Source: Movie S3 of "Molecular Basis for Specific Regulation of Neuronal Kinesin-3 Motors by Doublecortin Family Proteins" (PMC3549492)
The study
The authors reduce or remove the microtubule-associated protein doublecortin (Dcx), and its relative Dclk1, in cultured mouse neurons, and examine transport of cargo along microtubules by kinesin motors.

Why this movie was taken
It compares Vamp2-GFP in distal neurites of living wild-type neurons. Left panel, labelled "control": scrambled shRNA. Right panel, labelled "Dcx RNAi": shRNA against Dcx. The shRNA was introduced when the cells were dissociated, Vamp2-GFP at 3 days in vitro, and imaging was at 4 days. Vamp2 is a presynaptic vesicle protein; the GFP signal (shown in grey) marks Vamp2-carrying vesicles. Widefield epifluorescence, 60x objective, 37°C. Frames were acquired once per second for 120 s, but this file has about 70 frames, so the exact interval between them is unsure. No clock or scale bar is visible, and the direction of the cell body is not marked. The match to Movie S3 rather than S4 (mitochondria) rests on file order and labels.

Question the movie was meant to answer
How do Vamp2-GFP vesicles behave in distal neurites with and without Dcx knockdown?

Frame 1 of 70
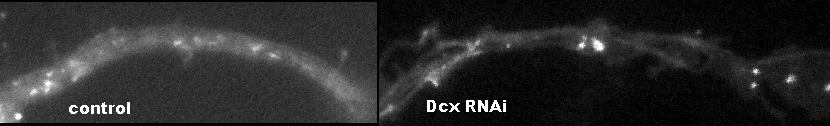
These are living distal neurites of young mouse neurons, where Vamp2, a presynaptic vesicle membrane protein made mainly in the cell body, must be delivered over long distances. In other work, kinesin-3 motors such as Kif1a haul Vamp2 carriers toward microtubule plus ends, which point outward in axons, while dynein brings cargo back. Doublecortin binds the microtubule lattice between protofilaments and is enriched in distal neurites, so it sits on the motors' own track. Removing it could hinder or ease motor binding and stepping, or act indirectly through microtubule stability. The movie asks how vesicle traffic changes.

At the start, the control neurite carries many small Vamp2-GFP puncta, densest toward one end, over a diffuse signal that is probably plasma-membrane Vamp2 plus unresolved vesicles. The Dcx-knockdown neurites hold fewer, brighter puncta, some adjacent, probably vesicle clusters or larger carriers. Here several thin processes cross and run together, and the close-up shows them converging, with Vamp2 concentrated in a short side projection. Both neurites therefore contain cargo, so knockdown has not abolished Vamp2 delivery. The differences in calibre and number of puncta could reflect the chosen neurites or expression level. One frame cannot tell moving from parked vesicles, and outward direction is unknown.

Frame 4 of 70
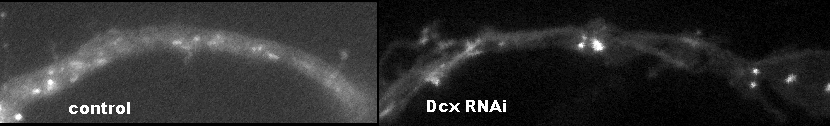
A faint Vamp2 carrier in the control neurite makes a fast directed run, while most cargo stays parked. It leaves a bright parked pair in the outer half of the shaft and, by frame 4, has covered more than one shaft width toward the crowded end, sometimes drawn out into a streak. A motor team is probably pulling it along one microtubule bundle, although its faintness leaves some doubt about identity. Nearer the crowded end, a patch of Vamp2 appears along one edge of the shaft and shifts the other way. It probably reflects vesicles arriving and bunching, but a carrier rising into focus in this thick process would look similar. The bright puncta there creep away from the crowded end in short steps.

In the Dcx-knockdown neurite, the large cluster and the puncta beyond it barely move. One faint punctum between the cluster and the converging processes shifts by about its own width away from the cluster, too little to tell a motor step from wobble on a tether. So few frames cannot show whether knockdown changes run frequency or speed.

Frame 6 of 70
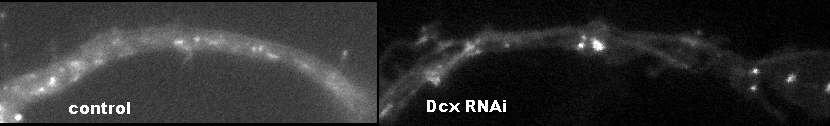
In the control neurite, Vamp2 carriers move quickly in both directions, so the motor tracks are being used both ways. The patch that had gathered along one edge breaks away from the crowded end and advances about half a shaft width per frame, the pace expected of a processive run rather than diffusion. Along the opposite edge, a faint punctum moves toward the crowded end, slowly and then in a larger jump; its identity across that jump is uncertain. This would fit opposing motors such as kinesin and dynein. Nearby, the lower of two bright carriers stretches along the shaft and its brightest part closes on its slower neighbour, leaving a weaker tail. A motor is probably pulling one vesicle out of a small cluster, though a single carrier elongating under tension would look alike.

In the Dcx-knockdown neurite, the large cluster stays put. The faint punctum near the converging processes springs back almost to where it began, so its earlier shift was not sustained and fits a tethered vesicle or weak, intermittent motors. Nothing there runs like the control patch, but two frames are too few to assign that to Dcx.

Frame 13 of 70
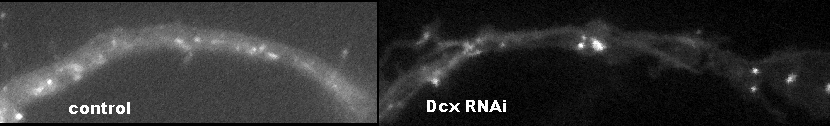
The fast outbound Vamp2 carrier in the control neurite keeps running away from the crowded end until about frame 10, when it reaches the bright mid-shaft group and can no longer be resolved. From its start it has covered about two shaft widths in six frames, so the motors stay engaged over many steps. On the opposite edge near the crowded end, a faint carrier lengthens and shifts quickly the other way before it is lost. Other cargo alternates between short runs and stalls: the lower carrier stretches into a streak that almost reaches its bright neighbour, then shortens further back, while the neighbour creeps slightly toward the crowded end. Opposing motors or a tether could cause this, but overlapping vesicles sliding past one another would look similar.

In the Dcx-knockdown neurite, the large cluster and the isolated puncta stay near their places. Vamp2 in a short side projection beyond the converging processes slides to its base by about frame 10 and shifts back up by frame 13, so local movement persists there. No comparable long run appears yet in the knockdown.

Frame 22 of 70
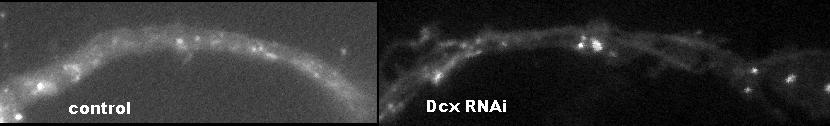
A parked Vamp2 group in the outer half of the control neurite releases a carrier that runs away from the crowded end. The group is bright at frame 14, a streak emerges from it at frame 15, and a punctum crosses the dim stretch beyond, covering more than one shaft width by about frame 19 before it slows to a creep. A parked group can therefore be a store from which motors draw vesicles. Near the crowded end, the bright carrier makes a short, quick run toward that end, draws up beside its lower neighbour by frame 17, then stalls. The lower carrier compacts and then fades to a faint streak; its vesicles may have dispersed, left focus or become unresolved from the bright carrier, so fusion cannot be inferred.

The Dcx-knockdown neurite is less still than before. Where its processes cross, a Vamp2 patch slides away from the large cluster toward the junction patch until about frame 16, then slows and fades. A small punctum also appears beside the large cluster at frame 18 and edges away toward the isolated pair, probably leaving the cluster. One member of that pair then shifts toward the cluster while its partner stays put, arguing against whole-neurite drift. Transport thus persists after knockdown, but these runs are shorter than the control carrier's.

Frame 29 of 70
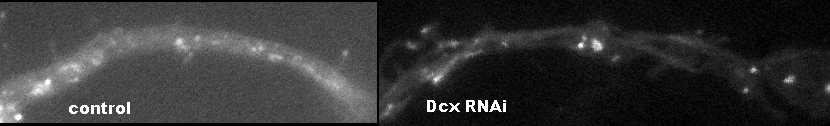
In the control neurite, the bright Vamp2 carrier reverses. After running toward the crowded end and stalling, it barely moves until about frame 24, then travels the other way in small steps, fastest between frames 27 and 28, and slows again by frame 29. The same carrier can therefore be driven both ways, probably because opposing motors stay attached and take turns dominating, though release from a tether could also start the run. The fainter lower patch becomes distinct again as the bright carrier pulls away. This suggests the two had overlapped rather than fused, although vesicles left behind or returning to focus would look similar. In the outer stretch, the carrier that left its parked group only creeps on, so its run has ended.

In the Dcx-knockdown neurite, the small punctum continues away from the large cluster, covering about as much ground as the bright control carrier but more evenly and slowly. On a thin process beside the side projection, a Vamp2 punctum brightens from a faint smear and is compact by about frame 28, probably a carrier that arrived there or gathered from spread vesicles. Short runs thus occur in both neurites; one carrier in each cannot assign a difference to Dcx loss.

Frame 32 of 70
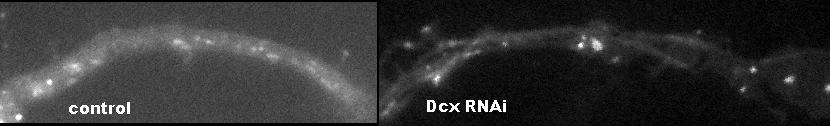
A diffuse Vamp2 carrier in the outer stretch of the control neurite sets off toward the crowded end. A broad patch gathers there at frames 30–31, and by frame 32 its front has advanced by about half a shaft width. Its blur suggests a carrier slightly out of focus or a loose group of vesicles travelling together, probably drawn by motors along one set of microtubules. Meanwhile the bright carrier nearer the crowded end has slowed to a crawl, edging away from its lower neighbour, so its last reversal was a short burst between pauses. At mid-shaft, a rounded patch stretches along the shaft and a small punctum beside it becomes distinct; vesicles may be separating from a parked group, although a focus change would look similar.

In the Dcx-knockdown neurite, the large cluster stays parked. One member of the isolated pair creeps slightly toward it while its partner holds still, so local movement persists. The control shows the faster movement here, but three frames cannot show whether that run will be sustained.

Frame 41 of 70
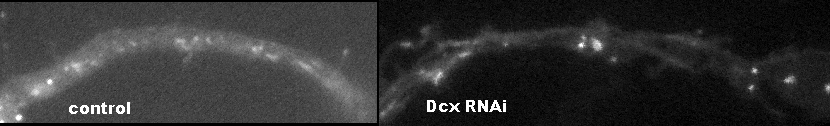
Several Vamp2 carriers cross the control neurite in both directions. The diffuse carrier keeps running toward the crowded end, leaves the outer stretch and draws level with the parked pair by about frame 40. In the opposite direction, a faint carrier leaves the crowded region near frame 35 and crosses a dim stretch for more than one shaft width by frame 41. Along the shaft edge, a streak passes the parked bright carrier toward the crowded end between frames 33 and 37, then blends into the lower patch. In the outer stretch, a punctum that had crept outward reverses from about frame 37. Opposing motors are therefore probably active throughout this shaft, on separate cargoes and sometimes on the same one.

The Dcx-knockdown neurite also shows a reversal. The member of the isolated pair that had crept toward the large cluster moves back from about frame 33 to 39, then stalls beside its partner, which barely shifts. Recoil on a tether would look similar. The small punctum near the cluster also slips slightly back toward it, and the bright junction patch spreads into a short arm. Direction can switch in both neurites, but only the control sends carriers across long stretches here.

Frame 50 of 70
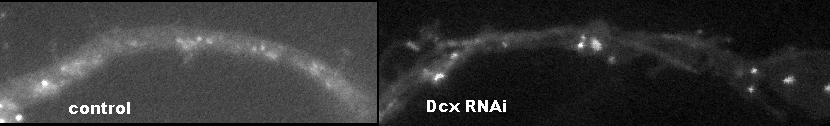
In the control neurite, a diffuse Vamp2 patch, probably the carrier that had reached the parked pair, travels on toward the crowded end and meets the bright mid-shaft group by frame 50. It has passed one parked group without stopping, so neighbouring vesicles share a track bundle yet behave independently. A smaller carrier moving the other way slows to a creep before mid-shaft. Nearer the crowded end, the bright carrier is parked until about frame 45, makes a short run toward that end, draws up against its lower neighbour by frame 47, then slips back slightly.

A Vamp2 carrier in the Dcx-knockdown neurite also makes a clear directed run. On one of the converging processes, an elongated patch holds still until about frame 45. It then shortens into a compact punctum and travels away from the large cluster toward the junction patch, slowing by frame 50. A motor probably pulled one vesicle free or gathered a strung-out carrier, although vesicles sliding into overlap would look similar. The junction patch loses its short arm; the large cluster and isolated pair stay essentially parked. Reduced Dcx therefore permits bursts, but this one covers about a fifth of the distance of the control run over a similar time.

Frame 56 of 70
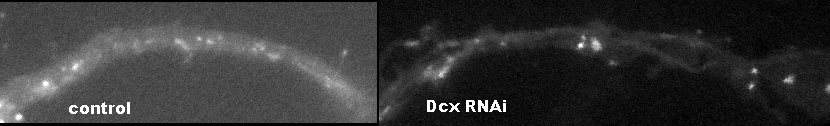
Vamp2 traffic in the control neurite is now plainly two-way. In the outer stretch, one carrier leaves a bright patch near frame 52 and runs toward the crowded end, reaching the parked pair by frame 56; this is more than one and a half shaft widths in four frames. Another punctum from about the same place steps the opposite way. On the crowded side, a further carrier starts a fast run away from that end by frame 55. Motors of both polarities are probably carrying separate vesicles along the same shaft. Near the crowded end, a diffuse patch sharpens into a punctum by frame 54 and stays put, probably vesicles bunching or a carrier coming into focus.

In the Dcx-knockdown neurite, cargo keeps redistributing where the processes converge. The carrier that had run away from the large cluster continues only at a creep. From about frame 53 the junction patch puts out an arm toward it while its bright core barely moves, perhaps as vesicles are drawn from an anchored bunch. The large cluster and isolated pair stay near their places. The long, quick runs are therefore confined to the control in this interval, although faint fast carriers could be missed where the knockdown processes overlap.

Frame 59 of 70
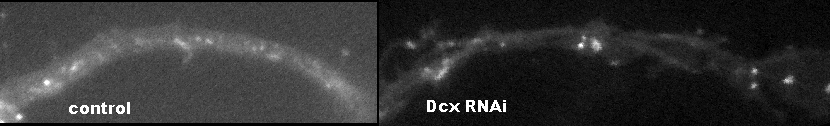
A Vamp2 carrier in the control neurite runs fast and steadily away from the crowded end. It covers about one shaft width between frames 57 and 59 and passes beneath the parked mid-shaft group without stopping, as expected of motors that remain engaged over many steps. A second carrier, heading toward the crowded end, fades near mid-shaft at about frame 58. Most of the brighter cargo only jitters: the bright carrier slips toward the crowded end at frame 57, rebounds past its starting point by frame 58 and stops. Its upper neighbour holds still through that rebound, so neurite drift is unlikely; by frame 59 that neighbour dims and stretches along the shaft.

In the Dcx-knockdown neurite, movement is local. One member of the isolated pair edges away from its stationary partner until frame 58, then jumps back, which could be motor switching or recoil on a tether. The junction patch tightens briefly and spreads again, while a streak farther along that process vanishes, perhaps a carrier leaving the field. The small punctum near the parked cluster begins to edge toward the pair. The contrast here is between a long control run and short knockdown steps.

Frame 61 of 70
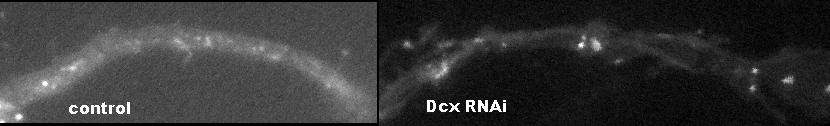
The fast outbound Vamp2 carrier in the control neurite reaches the bright mid-shaft puncta and squeezes past them. It appears beside them at frame 60 and makes one look elongated at frame 61, so this change is passing cargo rather than a parked group spreading. Parked vesicles evidently do not block the track, probably because the shaft holds many parallel microtubules. Behind it, the bright carrier and its upper neighbour only inch toward the crowded end.

In the Dcx-knockdown neurite, the small punctum beyond the large cluster starts a directed run: it moves farther toward the isolated pair at each frame while the cluster stays parked. Motors can therefore still pull cargo away from a parked cluster when Dcx is reduced. Within the pair, one member close to its partner through frame 60 jumps away by frame 61, probably motors taking turns or a carrier swinging on a tether. The junction patch only changes shape. The knockdown punctum moves about a quarter as far per frame as the control carrier, assuming the two panels share scale and timing.

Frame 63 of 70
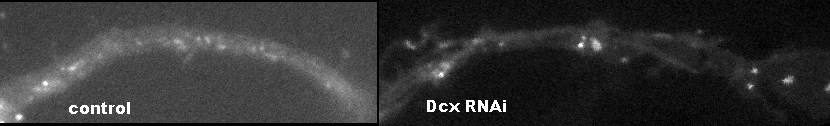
The fast control carrier clears the parked mid-shaft group. At frame 62 it overlaps the group and makes it look curved; by frame 63 it stands alone as a bright punctum beyond it. The parked puncta keep their places, so this was one vesicle carrier passing through rather than the group coming apart. Nearer the crowded end, a fainter punctum probably runs the opposite way, drawing level with the bright carrier at frame 62 and lying past it by frame 63, though its identity across that larger jump is uncertain. The bright carrier itself only slips and rebounds, and its upper neighbour stays parked, so their motors appear to act independently.

In the Dcx-knockdown neurite, the small punctum speeds up toward the isolated pair and now moves by nearly half its own width each frame. Steady movement in one direction favours motor-driven transport over jitter. The pair's mobile member shifts slightly, and the junction patch compacts again. Directed transport is thus visible in both neurites at once, but the control carrier still covers several times more ground per frame.

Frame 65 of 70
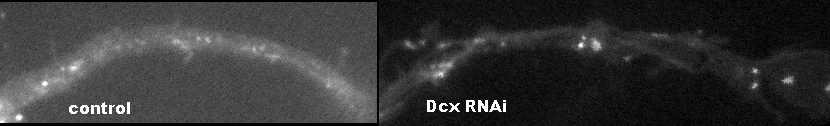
The fast control carrier keeps going away from the crowded end. It crosses the gap beyond the mid-shaft group at frame 64 and, drawn out as a streak, reaches the next parked pair at frame 65. The run has now lasted about ten frames without a reversal, which fits a processive motor team. Near the crowded end the bright carrier instead slips and returns almost to its starting place, probably a balanced tug between opposing motors or a swing on a tether. Its upper neighbour hardly shifts, so the shaft itself is not swaying. The faint punctum that seemed to run toward the crowded end has not advanced; only a weak smear remains near its last position, so it has stalled or was misidentified.

In the Dcx-knockdown neurite, the small punctum continues toward the isolated pair, more slowly than a moment ago. The pair's mobile member shifts away from the cluster while its partner holds still. The junction patch spreads along its process again without releasing a clear carrier. Both neurites therefore show a sustained run, but a fast, far-travelling one only in the control.

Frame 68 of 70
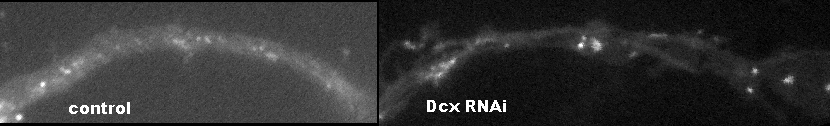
The fast control carrier passes the second parked pair, overlapping it at frame 66 and moving on toward the next bright group by frame 68. It slows slightly beside parked cargo but does not stop, so separate tracks or a motor team strong enough to pass obstacles are probable. Near the crowded end, two carriers break out of their stalls and step toward that end. The bright carrier creeps the opposite way through frame 67, then reverses sharply; its upper neighbour advances the same way in that last step, leaving a dim streak behind. A faint punctum beside them stays put, so neurite drift is unlikely.

In the Dcx-knockdown neurite, the small punctum keeps running toward the isolated pair. A compact Vamp2 streak on the upper process slides slowly the other way, toward the cluster, so movement remains two-way after knockdown. The pair's mobile member sits still until frame 67, then jumps away from its stationary partner. These movements are steady but short compared with the control run; the uncertain frame spacing prevents true speeds from being given.

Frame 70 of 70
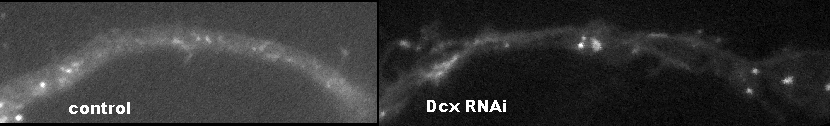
The fast control carrier emerges beyond the outer bright group: that group looks stretched at frame 69, and by frame 70 a separate punctum lies past it. Since frame 55 this carrier has crossed about two-fifths of the visible shaft, about six shaft widths, without reversing. Near the crowded end, the bright carrier steps away and returns by frame 70 while a faint punctum beside its upper neighbour stays put, which again fits opposing motors or a tether. Between these two carriers, a diffuse patch gathers and tightens, probably vesicles bunching or rising into focus.

In the Dcx-knockdown neurite, the large cluster and isolated pair are parked. The small punctum slows as its path turns in toward the nearby process; since about frame 57 it has gone roughly one-seventh as far as the control carrier. The junction patch loses its distinct spots and smooths out.

Across the movie, reduced Dcx leaves Vamp2 delivery, bursts and reversals possible, but long fast runs appear in both directions only in the control. This suggests that Dcx supports sustained transport, although one field per condition, unlike processes and unknown orientation leave the cause open.

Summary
Vamp2 carriers ride microtubules, probably driven by opposing kinesin and dynein motors, while other vesicles sit anchored or lack active motors. Times are frame numbers because the interval is uncertain. In both neurites the brightest cargo mostly stays parked or steps back and forth. In the control, fainter carriers run past it in both directions. Toward the crowded end, one runs at frames 1–4, a diffuse one probably travels from the outer stretch to mid-shaft at frames 30–50, and one runs at frames 52–58. Away from that end, runs occur at frames 4–10, 14–19 and 35–41, and one carrier crosses about two-fifths of the visible shaft at frames 55–70 without reversing. The brightest control carrier runs by frame 17, reverses at frames 24–29, runs back at frames 45–47, then slips and rebounds.

In the Dcx-knockdown neurite, a patch slides from the process crossing toward the junction patch (to about frame 16), and a carrier moves the same way at frames 45–50. A small punctum leaves the large cluster at frame 18, slips back slightly, then runs toward the isolated pair at frames 57–70. One member of that pair reverses (frames 33–39). Steadier neighbours argue against drift in both neurites.

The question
The movie answers this partly. Vamp2 vesicles in the control distal neurite combine parked cargo with long, fast, two-way runs. In the knockdown neurite cargo is still present, starts, stalls and reverses, but every clear run is shorter and slower. The fastest control carriers advance about ten pixels per frame for many frames; the clearest knockdown carriers advance two to three, and the quickest patch about five for only five frames. Carriers as bright as the control runners should have been visible between the large cluster and the isolated pair, and none ran fast there. This suggests that reduced Dcx impairs sustained transport, although residual Dcx or Dclk1 may support what remains. It does not establish the cause: there is one field per condition, the processes differ, equal scale and timing in the two panels are assumed, and outward direction is unknown. Whether fewer runs start, or runs end sooner, needs many tracked carriers.

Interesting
1. In the knockdown, the larger body of the cluster dims by over a third during the movie, more than its small neighbour (about one-seventh) or the shaft (about one-quarter). It could be a reservoir shedding vesicles, as the small punctum suggests, but the dimming begins before that punctum leaves and defocus or bleaching could contribute; confidence is low. Photoactivating Vamp2 in the cluster would test release.

2. The long control runner passed three parked groups at frames 58–70 without stopping. Parked cargo may therefore be held individually rather than by a blocked track; I am confident of the passage, less of the reason. Imaging Vamp2 with labelled microtubules, and acutely inhibiting kinesin or dynein, would show whether runners use separate tracks and which motor pulls them.

3. Vamp2 in the knockdown junction patch changed between compact and spread (frames 41–70). Cargo may pause where processes meet, perhaps at microtubule ends or crossings. Confidence is moderate for the rearrangement and low for the cause, since processes may overlap. Imaging EB3 comets with Vamp2, in both conditions, would test this.

